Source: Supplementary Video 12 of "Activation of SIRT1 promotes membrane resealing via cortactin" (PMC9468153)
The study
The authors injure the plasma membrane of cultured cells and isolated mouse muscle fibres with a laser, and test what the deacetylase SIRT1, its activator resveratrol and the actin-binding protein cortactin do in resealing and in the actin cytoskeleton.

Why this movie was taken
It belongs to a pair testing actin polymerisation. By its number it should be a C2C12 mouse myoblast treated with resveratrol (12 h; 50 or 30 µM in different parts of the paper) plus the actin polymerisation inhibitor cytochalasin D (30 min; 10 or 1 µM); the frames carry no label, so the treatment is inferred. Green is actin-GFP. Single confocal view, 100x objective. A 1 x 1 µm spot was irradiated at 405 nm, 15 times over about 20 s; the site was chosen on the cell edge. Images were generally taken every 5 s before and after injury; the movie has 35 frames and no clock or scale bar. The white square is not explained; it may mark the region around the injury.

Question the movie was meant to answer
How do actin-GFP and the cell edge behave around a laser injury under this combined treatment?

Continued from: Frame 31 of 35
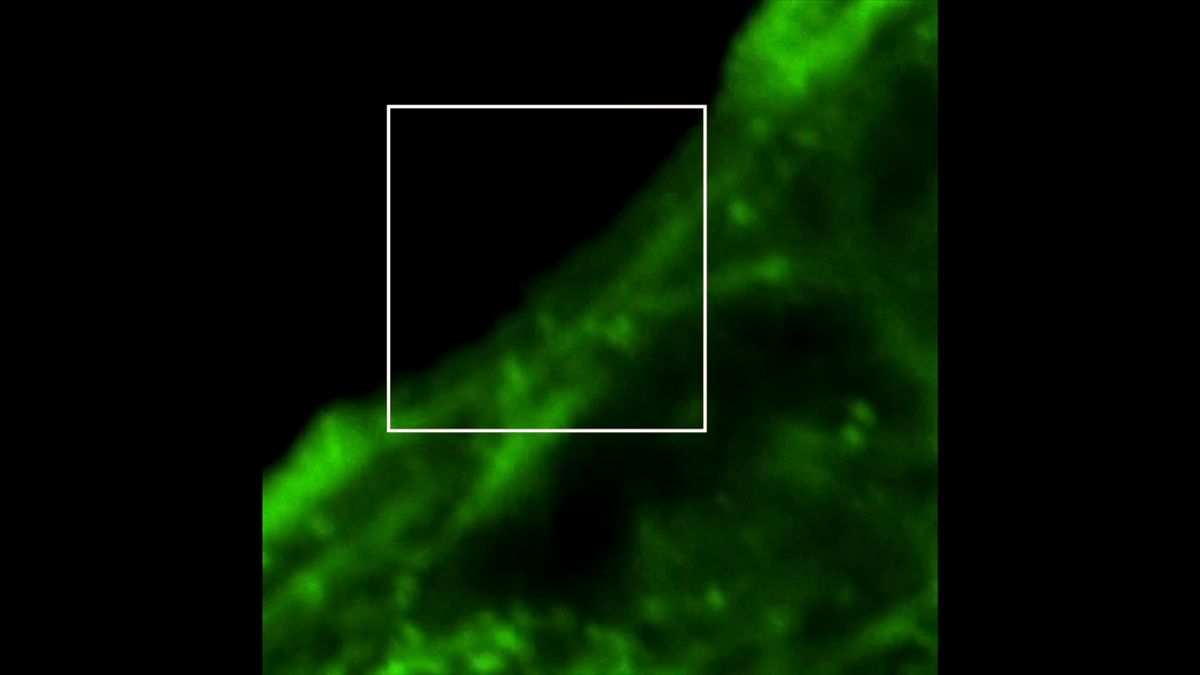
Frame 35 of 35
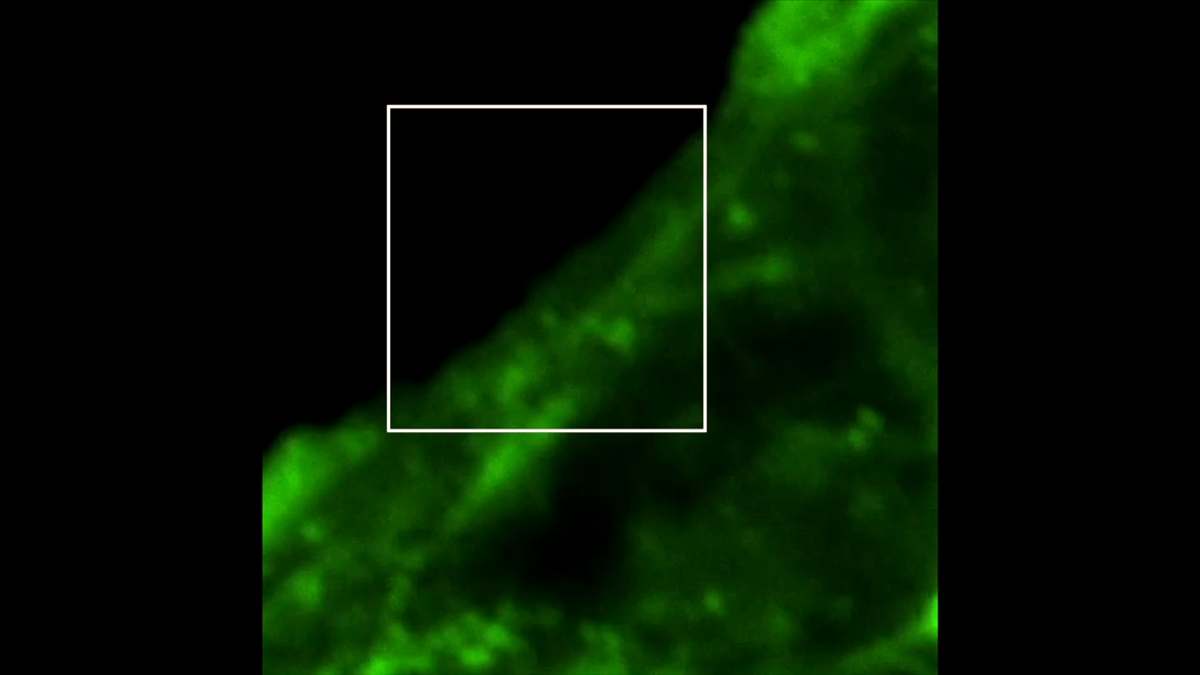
The lower arm of the severed cable is still creeping back at about its earlier pace. It moves twice as far as in the previous interval, but these closing frames are probably spaced about two to three times more widely, covering roughly 50 s, because the whole image changes and bleaches several times more per frame than before. No late acceleration can therefore be claimed, and the larger steps do not need a tether to break. Low myosin II pull or slow slipping of anchors still explains a steady slide. The upper arm also slips back slightly, and the gap widens by a little over a tenth.

The thin strand between the lower shoulder and the deeper spur breaks into separate dim patches, and the margin above it sinks. Filaments there may be stretched apart or lost as the arm withdraws; several deeper features blur or vanish together, so some of the fragmentation may be a slight focus change.

The movie ends with the gap still opening and no actin-GFP cable, ring or bright focus at the wound. That fits impaired polymerisation despite resveratrol, but without a labelled comparison and a membrane-rupture dye, neither the drug's role nor resealing can be decided.

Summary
The cell carries a thick cable of actin filaments along its edge, held under tension. The movie has no clock and its frames are unevenly spaced: the first few and last few steps seem to skip acquisitions, so at 5 s per acquisition it probably covers about four minutes. The cable is stable in frames 1–2. By frame 3 the laser has removed a short segment and the lower arm has just begun to slide; by frame 4 both ends recoil, showing that a loaded bundle was severed. Retraction is fastest in the early frames, led by the upper arm to frame 7, then slows. The upper arm nearly stops between frames 11 and 16, while the lower arm slides on and, from about frame 16 to the end, creeps at a nearly constant pace. The ends broaden, and the unsupported margin sinks into an arc that comes to lie along deeper strands, which probably take some of the load. The gap roughly triples between frames 4 and 35, and no actin-GFP cable, ring or bright focus forms at the wound.

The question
The movie answers this clearly as description and only partly as a drug test. Actin-GFP is lost at the injury (frame 3), the cut ends retract (frames 4–35), and the edge sinks inward, its middle holding from about frame 7 while the part beside the lower arm keeps settling as that arm withdraws. The gap gains a little diffuse signal by frame 4, then none, and no new actin structure. That fits blocked barbed-end growth overriding any benefit of resveratrol, but the treatment is inferred and only one cell is shown. The intact cortical cable also raises doubt, as 30 min of cytochalasin B dispersed such cortex in chick muscle cells and fibroblasts (PMC4847871). Other movies of the study, whose treatments are not marked on the frames, differ: in Video 10 actin-GFP does gather in the cut, so assembly can be seen with this method, whereas Video 11 recoils and stays unfilled much as here. Attribution needs labelled controls. No dye reports membrane rupture, so resealing is not answered.

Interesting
1. The two arms behave differently: the upper arm recoils far and then nearly stops, while the lower arm slides almost as one piece and keeps creeping for minutes. The upper arm may be better anchored, and the lower may be pulled by myosin II or slip past weak anchors. I am confident of the motion, less so of the cause. Blebbistatin or a ROCK inhibitor, with labelled myosin and adhesions and a recorded clock, would test it.

2. The margin stops sinking where deeper strands lie beneath it, while a deep node narrows into a strand. The inner network may form a second line of mechanical support. I am moderately sure of the first, less of the node, which focus drift could affect. Cutting those strands first, or imaging in three dimensions, would test it.

3. The upper arm's retracting end broadens into a coarse mesh. Filaments may bunch by contraction or splay as crosslinks fail, and cytochalasin-weakened bundles might do this more readily. I am fairly sure of the broadening, unsure of the cause. Labelled α-actinin and myosin, with and without the drug, would separate these.

